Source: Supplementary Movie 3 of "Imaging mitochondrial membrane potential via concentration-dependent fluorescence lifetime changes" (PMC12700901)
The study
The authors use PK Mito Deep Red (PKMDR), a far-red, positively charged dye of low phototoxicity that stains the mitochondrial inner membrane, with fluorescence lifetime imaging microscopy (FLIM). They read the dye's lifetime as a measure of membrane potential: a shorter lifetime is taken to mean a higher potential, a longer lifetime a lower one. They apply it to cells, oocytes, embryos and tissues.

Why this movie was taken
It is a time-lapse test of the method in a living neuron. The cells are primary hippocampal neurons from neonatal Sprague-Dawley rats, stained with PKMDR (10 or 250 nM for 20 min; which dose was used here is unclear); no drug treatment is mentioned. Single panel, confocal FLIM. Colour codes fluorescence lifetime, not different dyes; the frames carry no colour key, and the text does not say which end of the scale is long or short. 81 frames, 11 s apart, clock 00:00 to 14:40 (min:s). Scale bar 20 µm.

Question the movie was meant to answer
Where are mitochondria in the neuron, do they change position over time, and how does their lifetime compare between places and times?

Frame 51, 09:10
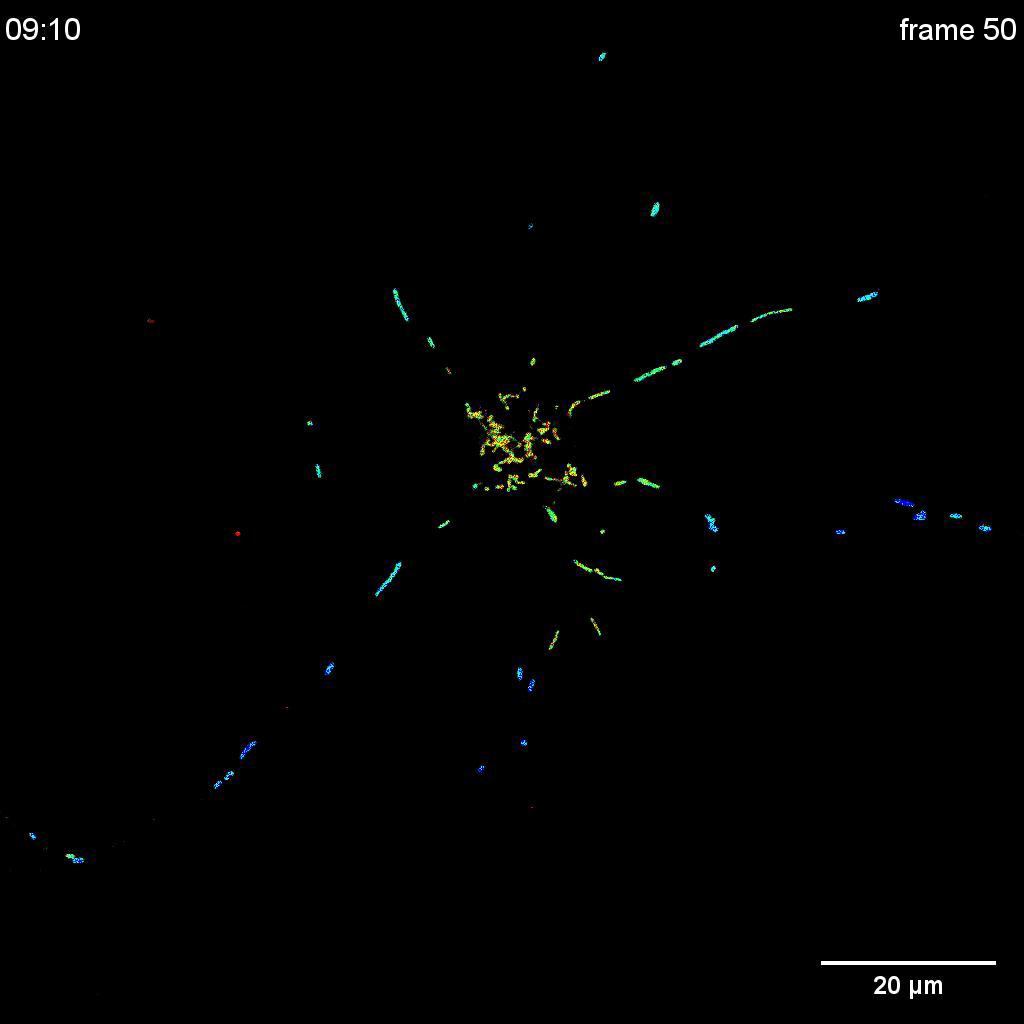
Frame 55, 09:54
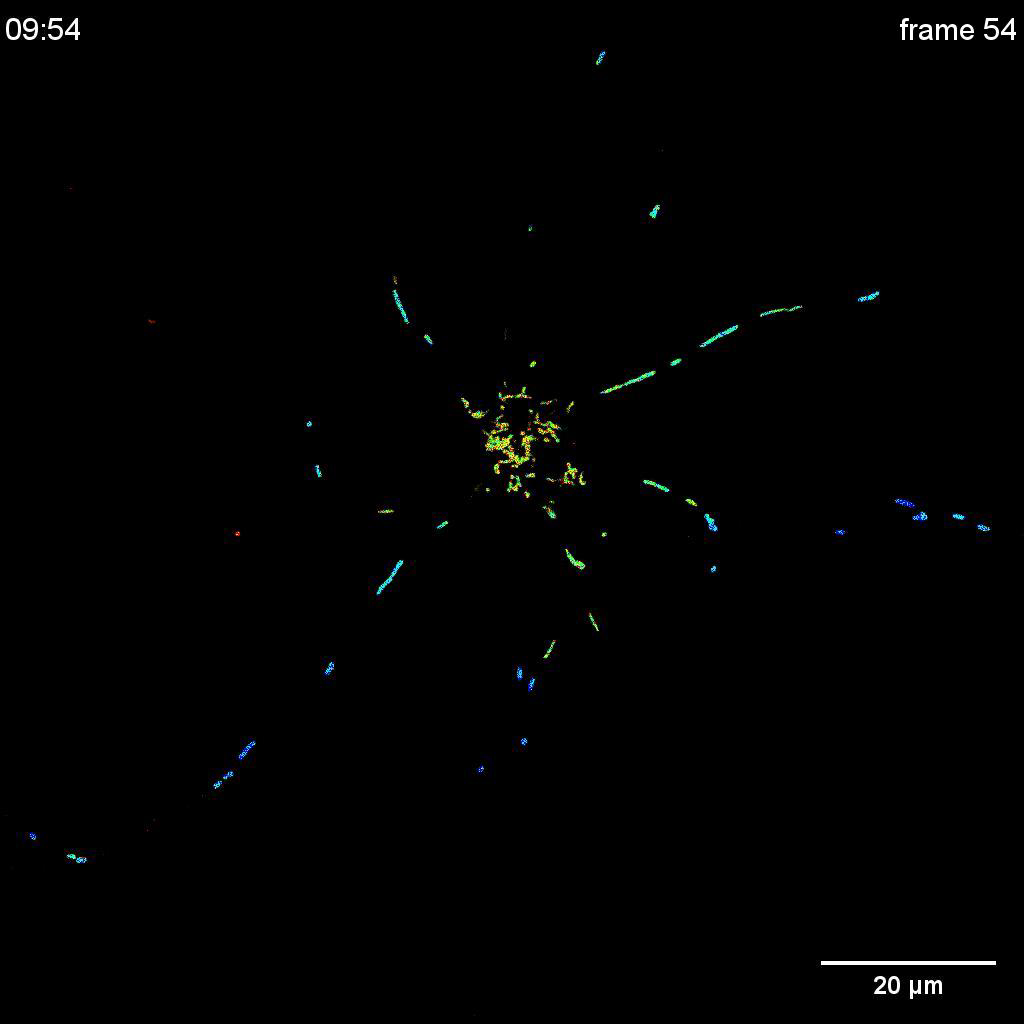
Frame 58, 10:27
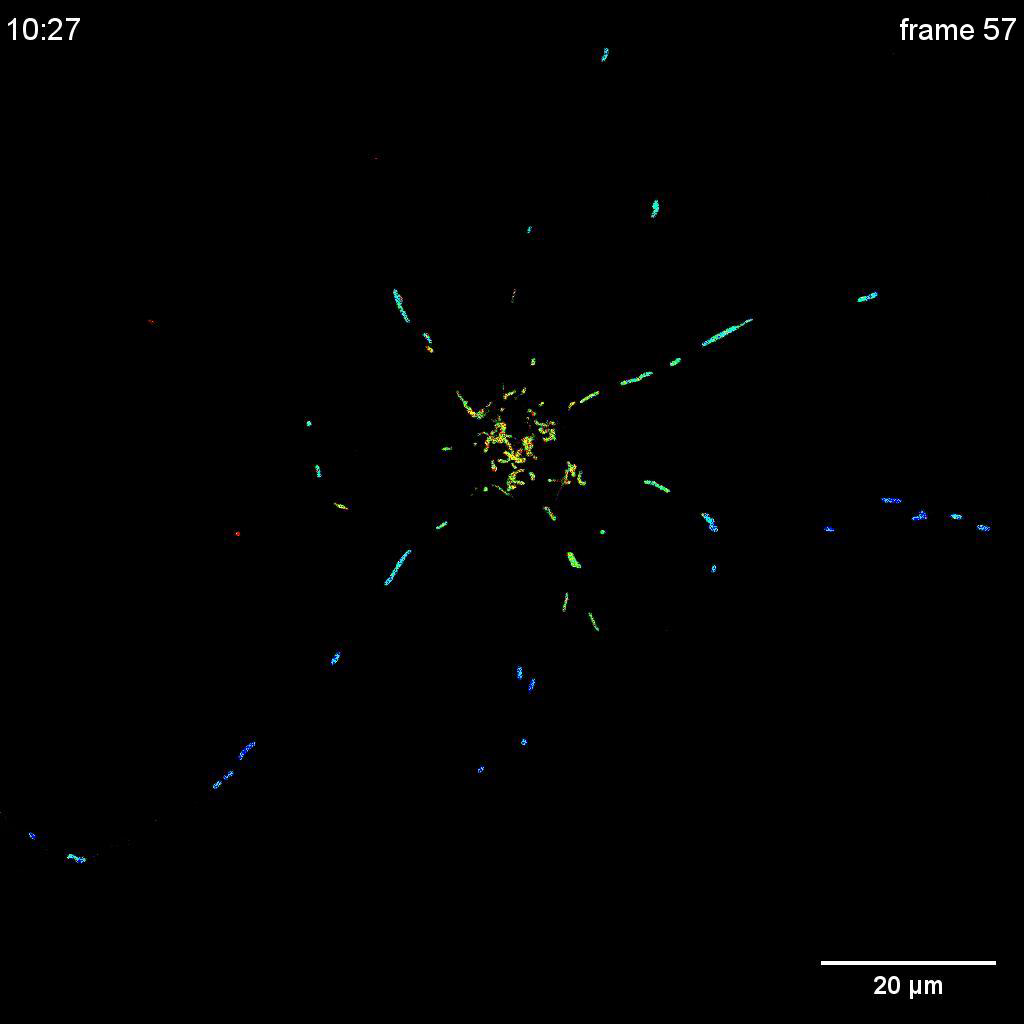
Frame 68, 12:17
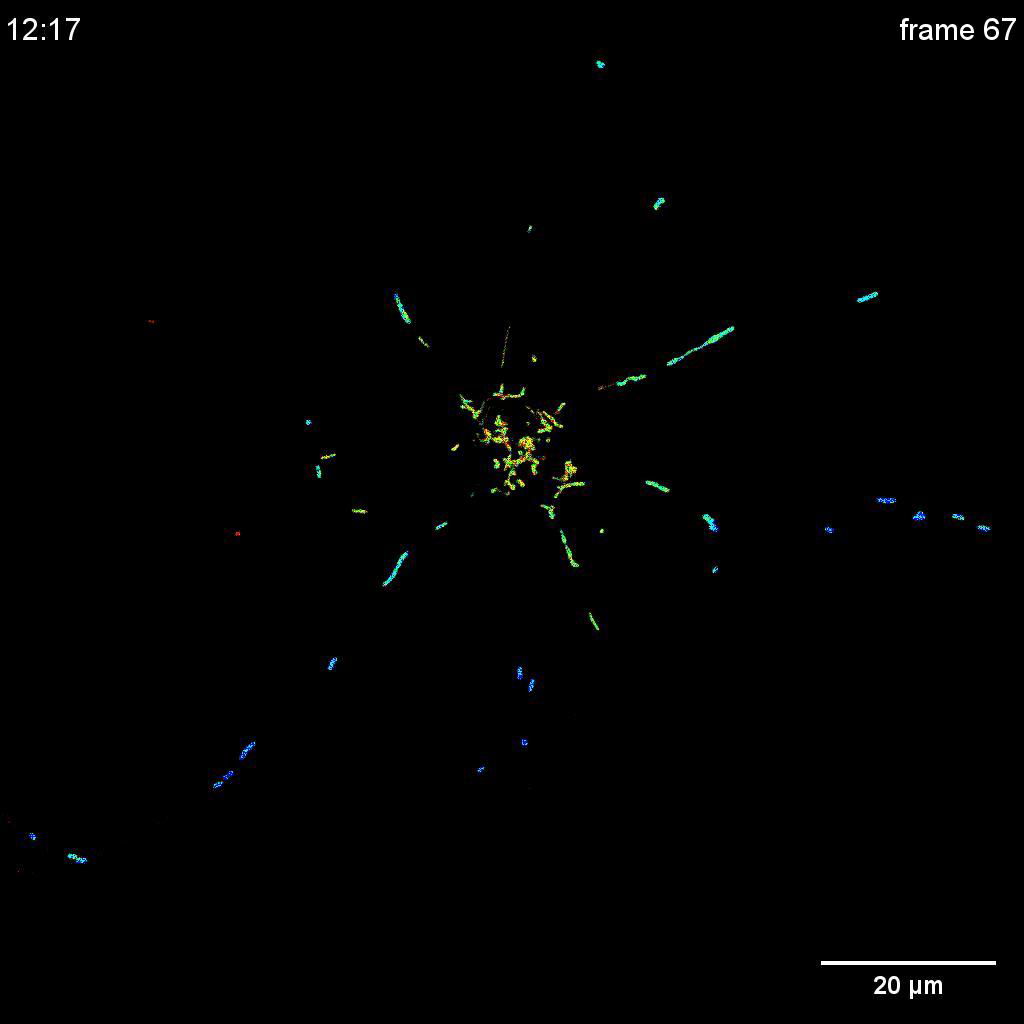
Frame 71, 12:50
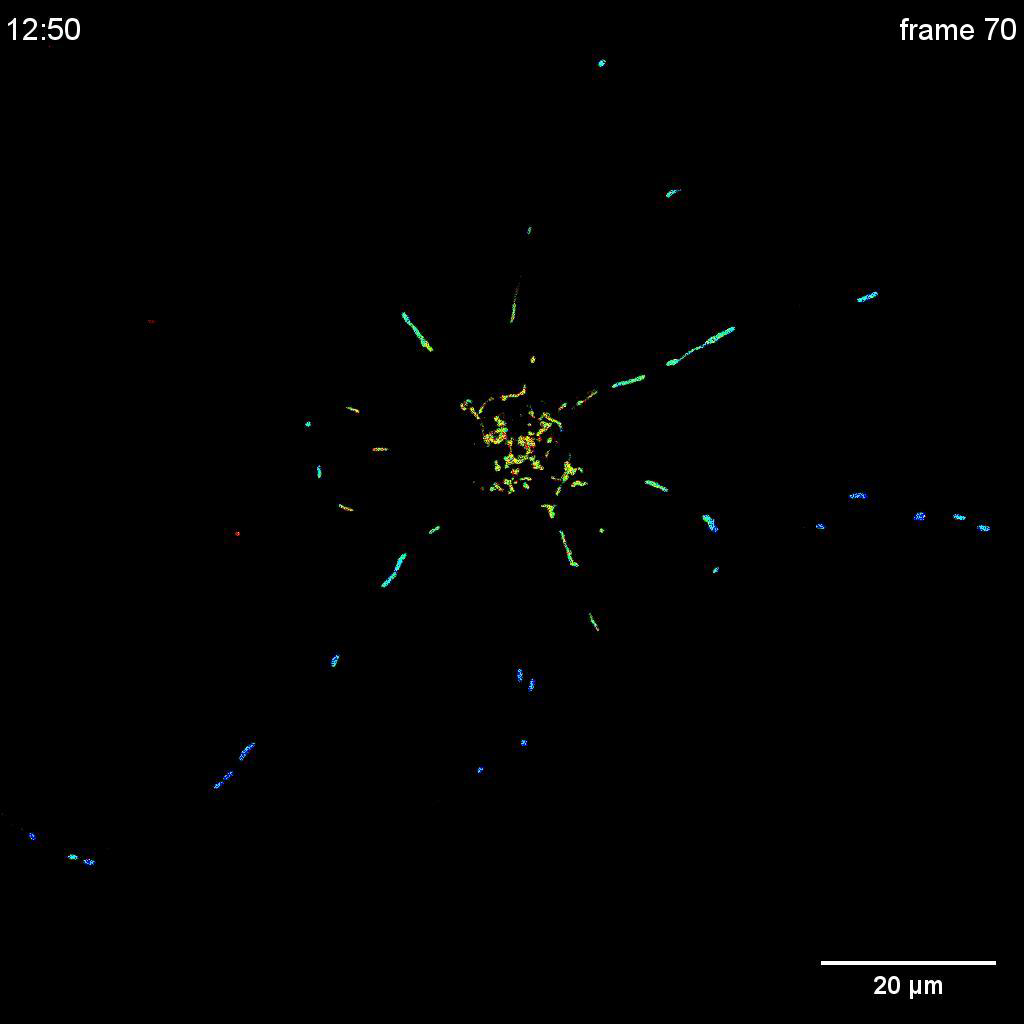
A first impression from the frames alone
Docked mitochondria let go only after a soma-like traveller touches them, and then always move toward the soma. Three mitochondria in place since 00:00 leave their positions late in the movie, each after contact. A small proximal one has a soma-like companion beside it from about 09:32 to 11:11 and leaves by 11:33. Its longer outer neighbour is contacted around 12:28 and lies about 4 µm nearer the soma by 13:23. A third, in another neurite, is reached around 13:12 and is pulled in until 14:40. A body formed in the long neurite by 09:32 also shifts 1–2 µm inward before it splits. From other work, docking uses anchors such as syntaphilin and motors act through Miro/TRAK. My inference is that contact could release the anchor, lend motors, or let the traveller tow its partner. Because many other contacts did not move the docked partner, chance or a shared local trigger such as calcium remains possible. The consistent inward direction is what stands out.

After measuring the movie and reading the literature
Parked mitochondria sometimes leave joined to a traveller
In one rat neuron, three of six parked mitochondria that moved off did so toward the cell body after a roaming mitochondrion joined them, one pair travelling as a two-toned unit, but the other three moved without any visible contact and most touched ones did not leave, so contact is neither required nor sufficient.

What could not be tested comes first: there is one neuron, a frame every 11 s, no label for membranes, anchors or motors, and no second neurite movie. Cause and mechanism are therefore inference.

The first reader proposed that parked mitochondria let go only after a soma-like traveller touches them, and then always move to the soma. Among 21 trackable parked bodies I scored six releases. Three followed contact and went inward; three had no visible contact, and one of those went about 3.5 µm outward. Of seven bodies scored as contacted, four stayed. Contact is thus neither necessary nor sufficient, and the inward bias cannot be separated from the 2 of 3 uncontacted bodies that also went inward.

The three contact cases are real in the pixels. In the western neurite a body stays put for 13 minutes. A traveller from the soma arrives at frame 73, and from frame 75 the pair moves about 10 µm back toward the soma, cyan part trailing and yellow part leading. The outer half is cooler in hue in all five frames 75-79 (differences 40-84), whereas the parked body alone scattered between -27 and +40; the tones are even at frames 80-81. Against a clean reading, frame 74 shows no two tones, and single frames of a lone traveller are noisy. In the north-western neurite a small body vanishes between frames 63 and 64 with a warm companion, its identity resting on colour, and its longer neighbour is drawn out at its inner tip before its outer end follows. That neighbour had tolerated contact on its outer end for over 12 frames, and both had crept inward by 0.8-1.3 µm before contact.

Releases are more frequent after contact, 15-18-fold and about 9-27-fold across definitions. But events were chosen by eye, frames are not independent, and contacted releases lie nearer the soma than uncontacted ones. Inside the travellers' zone, counting two episodes, p is about 0.02, post hoc.

The simplest account is towing: the visitor joins the inner end, turns back as other travellers do, and takes its partner along. I give 0.55 for the western case and 0.4 for all three; chance about 0.3.

The source paper shows this neuron only to 165 s and reports transport, not contacts. Fusion between moving and stationary neuronal mitochondria is well known, and about one contact in 14 fuses in cortical neurons. What remains new, in the passages I could read, is a parked mitochondrion leaving with its visitor; the main kiss-and-run paper could not be opened.

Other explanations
(a) Chance coincidence of spontaneous restarts with frequent contacts: about 0.3. For: 3 uncontacted shifts, contacts without release, only 2 independent episodes, post hoc choice. Against: ratio 9-27 depending on definition, and case 3 moved about 22 s after contact following 13 min of rest. (b) Shared local trigger (calcium, microtubule or motor state) moving both partners: about 0.2. For: pre-contact creep in NW and two NW departures within about 70 s. Against: in case 3 the traveller moved (f71-73) before the parked body did (f75). (c) Anchor release (syntaphilin) or lent motors (Miro/TRAK) without towing: about 0.05, cannot be separated here. (d) Projection overlap, colour misidentification or display artefact: about 0.05, mainly case 1; lateral drift, repeated frames and area changes excluded, axial position not measured. Fusion versus tether is a sub-question within towing: hue evens out at f80, about 77 s after first contact, but compressed hue is too noisy to decide.

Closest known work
Nearest opened: PMC4705540, Drosophila axons: 27 of 35 fusion/fission events were between stationary and moving mitochondria; recovery of bleached stationary ones always coincided with a passing mover; dOpa1 knockdown lowered the retrograde fraction and velocity. Same: movers join parked ones. Left as new: the parked partner leaving with the visitor, with lifetime marking which part is which. PMC3368829 (opened in part): a motile organelle fuses with a stationary one in cultured motor neurons; remobilisation not described in passages read. PMC4798454 (opened): about 1 in 14 contacts gives fusion in cortical neurons. PMC8216566 (opened in part): models parked mitochondria restarting at a fixed rate in either direction, or exchanging content by transient fusion. PMC9626967 (opened in part): reviews kiss-and-run and syntaphilin. PMC3981180 (abstract opening only): pH flashes spread between contiguous mitochondria without matrix exchange. PMC2771091 (kiss-and-run and motility) could not be opened, so prior description of towing there is not excluded.

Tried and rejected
'Contact is necessary': rejected, 3 of 6 releases uncontacted. 'Always inward': rejected as a general rule by the outward mover; true for 3 of 3 contact-linked cases only. The NE body formed by about 09:32 emerged OUTWARD first and shrank back into its parent, so it is not a released parked organelle. Warm travellers beside the west body at f21-31 and f61-70 appear to lie on a crossing neurite; keeping or dropping them gives ratio 15 or 18. Tracker events in SW8, SW16, FE15 and FE19 were set aside as merges, splits, hops or slow shape change after viewing kymographs, a by-eye choice that affects the rate. The constant 3:3 split in a check is not independent support, since release frames were fixed; only exposure changed. Drift and repeats excluded.

